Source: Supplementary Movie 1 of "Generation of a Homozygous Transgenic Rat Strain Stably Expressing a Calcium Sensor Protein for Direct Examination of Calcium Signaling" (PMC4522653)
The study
The authors made a transgenic rat strain that expresses the fluorescent calcium sensor GCaMP2 from a CAG promoter, and test whether its heart tissue and cultured heart cells can be used to follow calcium signals and drug effects.

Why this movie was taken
It is part of the check that the sensor works in tissue. It is understood to show an acute slice, 300 µm thick, cut from the left ventricle of a transgenic rat, kept in HBSS in a glass-bottom dish and filmed as a time lapse on a confocal microscope (488 nm excitation, 505-535 nm emission). GCaMP2 is brighter when intracellular calcium is higher. The colours are artificial and code fluorescence intensity; no colour key is given, but dark blue appears to be the lowest. Single panel. The text links the movie to treatment with 10 µM ionomycin (a calcium ionophore) and 10 mM EGTA (a calcium chelator); whether this clip covers both additions, and when, is not stated. Frame interval and scale are not given.

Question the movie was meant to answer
Does GCaMP2 fluorescence in the slice change during the treatment, and if so, where and how over time?

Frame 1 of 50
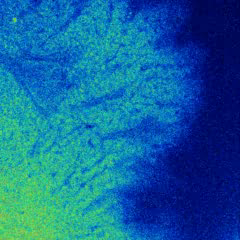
The ventricular wall is mostly cardiomyocytes, packed into branching, roughly parallel bundles with capillaries and connective tissue between them. In a working heart, each action potential opens L-type channels; the entering calcium releases more from the sarcoplasmic reticulum through ryanodine receptors, myofilaments contract, and SERCA and the sodium-calcium exchanger then clear it. Here GCaMP2, whose calmodulin domain binds calcium and brightens the fluorophore, reports that calcium. The CAG promoter is active in most cell types, so fibroblasts and vessel cells may contribute too. Ionomycin would carry calcium across membranes without channel gating, and EGTA would remove it from the bath, so together they test whether the sensor can follow calcium up and down in intact tissue.

The slice already carries a moderate signal throughout, well above the dark bath beyond its lobed cut edge. Elongated dim clefts follow the local fibre direction and probably mark gaps or vessels between bundles. Signal is strongest in the tissue deep to one side and fades toward the margin. That gradient need not be a calcium gradient: tissue thickness, tilt through the focal plane or damaged cells at the cut could all produce it. One frame cannot show whether calcium is at rest, or whether any drug is present, so this serves as the starting reference.

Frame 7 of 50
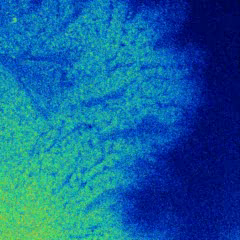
The slice holds its calcium steady over these first seven frames. GCaMP2 signal stays at nearly the same level in every bundle, with differences no larger than the frame-to-frame noise, and no bright patch or front travels along the fibres. The clefts between bundles and the lobed cut edge also keep their positions, so the myocytes are not visibly shortening.

This fits unstimulated ventricular muscle, which has no pacemaker of its own: with no action potentials arriving, SERCA and the sodium-calcium exchanger would balance slow leaks and hold calcium low. The frames cannot prove rest, though. Transients lasting a fraction of a second could fall between frames, and a tissue already at a drug-induced plateau would look just as flat. If ionomycin or EGTA is still to come, this stretch is the baseline; there is no sign yet of either taking effect.

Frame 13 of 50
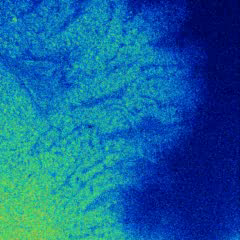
The slice still holds its calcium level: from frame 7 through 13, GCaMP2 signal stays within flicker in both the brighter deep tissue and the thin margin, and no wave travels along the bundles. Slow leak and clearance therefore still appear balanced, with no sign of an ionomycin-driven calcium load or of depletion by EGTA. The clefts and bundles keep their places and pattern, so the myocytes are neither shortening nor drifting sideways to any visible degree. A finer-looking texture in the last frame is image encoding, not contraction.

What does change is outside the cells: the bath beside the cut edge brightens slowly and steadily, by a few per cent. Cells opened by the cut could be losing sensor into the calcium-containing HBSS, where it would stay bright. A slow focal drift that spreads glow from the tissue is an alternative. Either way, light in the bath does not report cytosolic calcium.

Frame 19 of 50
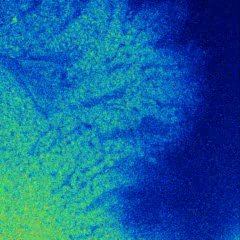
The slice still shows no sustained calcium change through frame 19. GCaMP2 signal in the deep tissue and main bundles stays within frame-to-frame flicker, and no front crosses the muscle. Leak and clearance therefore still appear matched, with neither an ionomycin-type load nor EGTA-type depletion evident. Signal from the deep muscle has not run down over nineteen frames, so bleaching is slight here.

The bath keeps brightening and now stands about a tenth to a sixth above its level at the start, while the outermost muscle has slipped down by about one twentieth. Sensor leaking from cut cells at the margin into the bath would do both, and so would a small loss of focus at the edge; the movie does not separate them. The clefts and bundles do not move, so there is no contracture, and this stretch serves as the baseline.

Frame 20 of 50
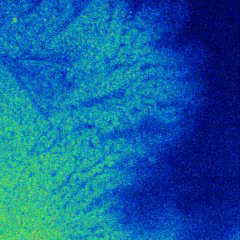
The muscle is probably being disturbed as this frame is taken. GCaMP2 signal in the upper three quarters of the field is unchanged, but below a straight line across the field the deep muscle and the bases of the lower bundles dim in one step, while a faint lobe of tissue just outside the lower cut edge brightens. A boundary that crosses bundles without following them is not anatomy. A confocal image is built line by line, so whatever happened began partway through the scan; addition of solution to the dish is a likely cause.

The clefts and bundles keep their places, so the slice has not shifted sideways. The dimming in deep muscle may come from a small focal change or from loss of glow above the tissue. The brighter lobe is at the exposed margin, where a bath-applied drug would arrive first, so an early local calcium rise is possible. One partial frame cannot separate these; a drug response should persist and spread inward, whereas a disturbance should settle.

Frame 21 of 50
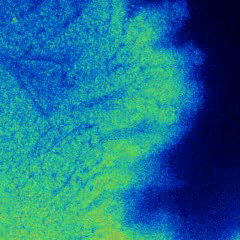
The outer muscle has abruptly brightened. In one step GCaMP2 signal rises in a broad band along the cut edge, from the upper lobes to the lower bundles, while the deep upper tissue and wedge stay level or dim slightly. This is far larger than the earlier flicker and is the first candidate drug response. Ionomycin arriving from the bath would reach exposed cells first and let calcium into them down its steep gradient, giving just this edge-first pattern.

The bath beside the muscle loses about half its signal in the same step, and the lobed edge sharpens against it. Calcium entry into cells would not darken the bath, but added solution would dilute or wash away a fluorescent haze that had been building there, perhaps sensor leaked from cut cells. The disturbance within frame 20 was therefore probably the start of an addition. A focal shift remains a rival, since it too could sharpen the edge, but the clefts stay in place and focus alone would not easily brighten a band this wide. A real calcium load should persist and spread inward.

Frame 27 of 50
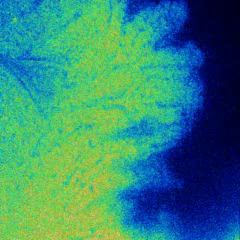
The muscle is now taking on a sustained calcium load that spreads inward from the cut edge, as expected if ionomycin has reached the slice. GCaMP2 signal climbs steeply in the outer and middle bundles and is near a plateau there by frames 23 to 24. It then rises in tissue progressively farther in; by frame 27 the upper deep tissue and the wedge between the two deep clefts are about four fifths loaded and the deepest muscle is still climbing. The outer muscle loaded within one or two frames while the deep muscle takes many. This broadening with depth fits drug diffusing in from the exposed margin better than a self-propagating wave. Calcium probably enters from the bath and leaks from the sarcoplasmic reticulum faster than SERCA and the exchanger can clear it.

This persistence makes focal movement, my rival at frame 21, unlikely as the main cause. The outermost muscle holds its earlier level apart from a small dip. The oblique cleft in the central muscle has faded and lost its earlier shape, so local contracture is possible, but brighter surroundings could mask it and the outline barely retracts.

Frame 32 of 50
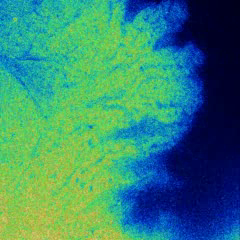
The calcium load is still working its way into the deepest muscle, while the bundles loaded first have stopped rising. GCaMP2 signal climbs gradually in the tissue farthest from the cut edge, most clearly below the lower deep cleft. The wedge between the deep clefts is dimmer than its neighbours but not late: it has almost levelled off, ahead of the deep muscle across the cleft, so it probably holds less muscle or lies at another depth.

This order fits slow ionophore penetration. Outer bundles may level off because influx and clearance rebalance or because this high-affinity sensor nears saturation.

The last two frames bring a new change at the exposed side. The bath dims in one corner at frame 31, then along the whole cut edge at 32, and the outermost lobes and rim lose a little GCaMP2 signal with it while the muscle behind them nearly holds. If EGTA has been added, it would take calcium from the bath, and from any leaked sensor there, before it reached cells. Dilution or a small focal change could look the same. There is no slice-wide fall, and the lobed outline barely moves.

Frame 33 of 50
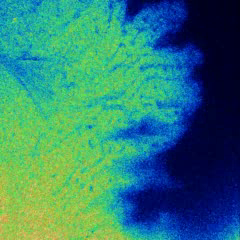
The outer muscle is now losing calcium signal, one frame after its outermost lobes began to dim. GCaMP2 signal falls along the whole cut edge, from the upper lobes to the lower bundles, nearly as much in the bundles just behind, and only slightly farther in. The deepest muscle below the lower cleft holds its level or brightens slightly. This roughly mirrors the edge-first rise at frame 21. EGTA added to the bath would bind its calcium and reach exposed cells first; ionomycin still in their membranes would then let calcium flow out, while deeper cells keep their load until the chelator diffuses in. The bath had already dimmed, which fits a change of solution.

A focal shift is still a rival. The marginal cleft has darkened and the fine gaps between bundles look crisper; calcium loss could cause this too, by dimming sensor or glow in the cleft. The lobed outline barely moves, so there is no clear relaxation or shortening. Bleaching should not be this abrupt or favour the edge. Calcium removal should persist and spread inward; a focal change could reverse.

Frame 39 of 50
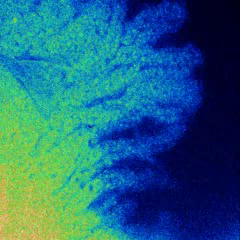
The outer muscle is now losing its calcium signal progressively, and the loss is moving inward along the path the load took. GCaMP2 signal falls with nearly every frame, first in the marginal lobes, then through the lower finger-like bundles and the central and upper bundles together. The outermost bundles change little by frames 38 to 39, while the deepest muscle below the lower cleft stays bright or rises slightly. This persistence and direction make a reversible focal shift, my rival at frame 33, unlikely as the main cause.

EGTA diffusing in probably reverses the gradient, so calcium leaves through ionophore-permeabilised membranes, helped by any remaining exchanger activity. Proton release as EGTA binds calcium could also dim this pH-sensitive sensor, and leakage of sensor from damaged cells could add to the loss.

Clefts between the outer bundles darken and lengthen, and the oblique cleft in the central muscle, present at the start and obscured under load, reappears in its old place. Bundles may be relaxing, but reduced glow from dimmer neighbours or some focal drift could also expose them; the upper lobes barely move.

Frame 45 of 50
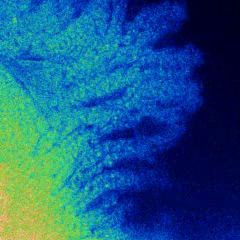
Calcium loss is now reaching the middle of the slice, and the lower finger-like bundles are emptying toward their bases. GCaMP2 signal there falls steadily through these frames, so the boundary with still-loaded muscle retreats inward. The central and upper bundles, already well down, dim more gently, and the wedge between the deep clefts fades too. The deepest muscle below the lower cleft remains loaded, with little change.

This fits EGTA penetrating from the bath and pulling calcium out of permeabilised cells. At similar distances from the cut edge, the lower muscle empties later than the upper muscle. It took on a stronger signal, so it may have more calcium to lose, be thicker, or lie nearer the glass where the chelator reaches it slowly; a near-saturated sensor would also hide the first part of its fall. The outermost muscle barely dims further, perhaps because little calcium-dependent signal remains there.

Oblique clefts in the lower muscle stand out farther inward while the lobed outline stays put. Dimmer surroundings probably expose them, though slight focal drift or bundle separation could contribute; clear mechanical relaxation is not visible.

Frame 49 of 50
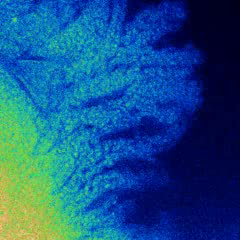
Calcium loss continues inward but more slowly, and it now reaches the border of the deep muscle below the lower cleft. GCaMP2 signal drops gradually there, so the boundary with still-loaded tissue retreats a little farther, at about half its earlier pace per frame. The wedge and the bundles above it dim mildly too, leaving the wedge close to its level at the start and the cleft between wedge and deep muscle more distinct. The core of the deep muscle stays bright, and the outer bundles barely change.

The slowing fits EGTA having to diffuse through a longer path of packed muscle, with calcium released by permeabilised cells occupying some of it on the way. The core may still hold its load because little free chelator has arrived, or because a near-saturated sensor hides an early fall. This region was also brightest before treatment, so not all its signal reflects ionophore loading.

The lobed outline and clefts stay in place and show no clear relaxation.

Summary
Ventricular myocytes keep cytosolic calcium low by balancing leak against SERCA and the sodium-calcium exchanger, and GCaMP2 reports any shift. From frames 1 to 19 the muscle held steady and still, while the bath beside it slowly brightened, perhaps from sensor leaking out of cut cells. Partway through the scan of frame 20 the lower field changed along a straight line, probably as solution was added. At frame 21 the bath lost half its signal and the muscle along the cut edge brightened abruptly. The rise spread inward; outer and middle bundles levelled by about 24 to 27, while the deepest muscle still rose beyond 32. This fits ionomycin diffusing in from the bath and letting calcium in faster than cells could clear it. At 31 to 32 the bath and outermost lobes dimmed, and from 33 the sequence reversed: outer muscle first, then the central, upper and lower bundles (34 to 45), then the border of the deep muscle by 49. EGTA stripping bath calcium, with ionomycin letting cellular calcium follow, probably explains this. At 49 the outer and lower bundles lie below their frame 1 level, the wedge is close to its own, and the deep core remains brighter than at the start. The lobed outline barely moved.

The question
Yes. GCaMP2 fluorescence in the muscle is essentially flat through frame 19, rises from 21, and falls in outer muscle from 32 to 33. Both changes start at the exposed margin and move inward over several frames, so the deep muscle loads late and is still loaded at 49. The movie answers clearly whether, where and in what order fluorescence changes (frames 19, 21, 27, 33 and 49). It answers only partly whether the cause is calcium: additions are not marked, there is no vehicle control, and focus, pH or sensor leakage could contribute. Bleaching is a weak rival, since the deep baseline did not run down. Without a frame interval or scale, no rates follow; some steps (23, 26, 36) are larger than their neighbours in many regions at once, so frames may not be evenly spaced. The deep muscle's final recovery is not seen.

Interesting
Outer bundles end dimmer than they began. The resting signal may include calcium-bound sensor inside cells, sensor may have been lost, or haze from fluorescent bath may have been removed; the bath itself ends far darker than at frame 1. The dimming is fairly certain, its cause is not. Adding calcium back at the end would help: recovery would favour calcium removal.

The loaded core ends sharply at the lower deep cleft, with the dimmer wedge just across it, but grades smoothly into the lower bundles. The two sides also differ in timing: the wedge loads sooner, levels at about 33 and then fades, as the upper tissue does, while deep muscle at a similar distance from the edge is still rising. The cleft may separate muscle compartments, or the two sides may differ in depth or thickness. I am confident of the contrast and timing, unsure of a barrier. Z-stacks with a fluorescent diffusion tracer and a membrane or matrix stain would test it.

A cleft in the central muscle is clear through frame 20, changes shape and fades by 25 to 32, and resembles its original form again by about 40, in the same place. Myocytes might contract locally and relax as calcium falls, but focus or surrounding glow could do this, so confidence is low. Repeating with a myosin inhibitor such as blebbistatin and a calcium-insensitive structural label would separate them.

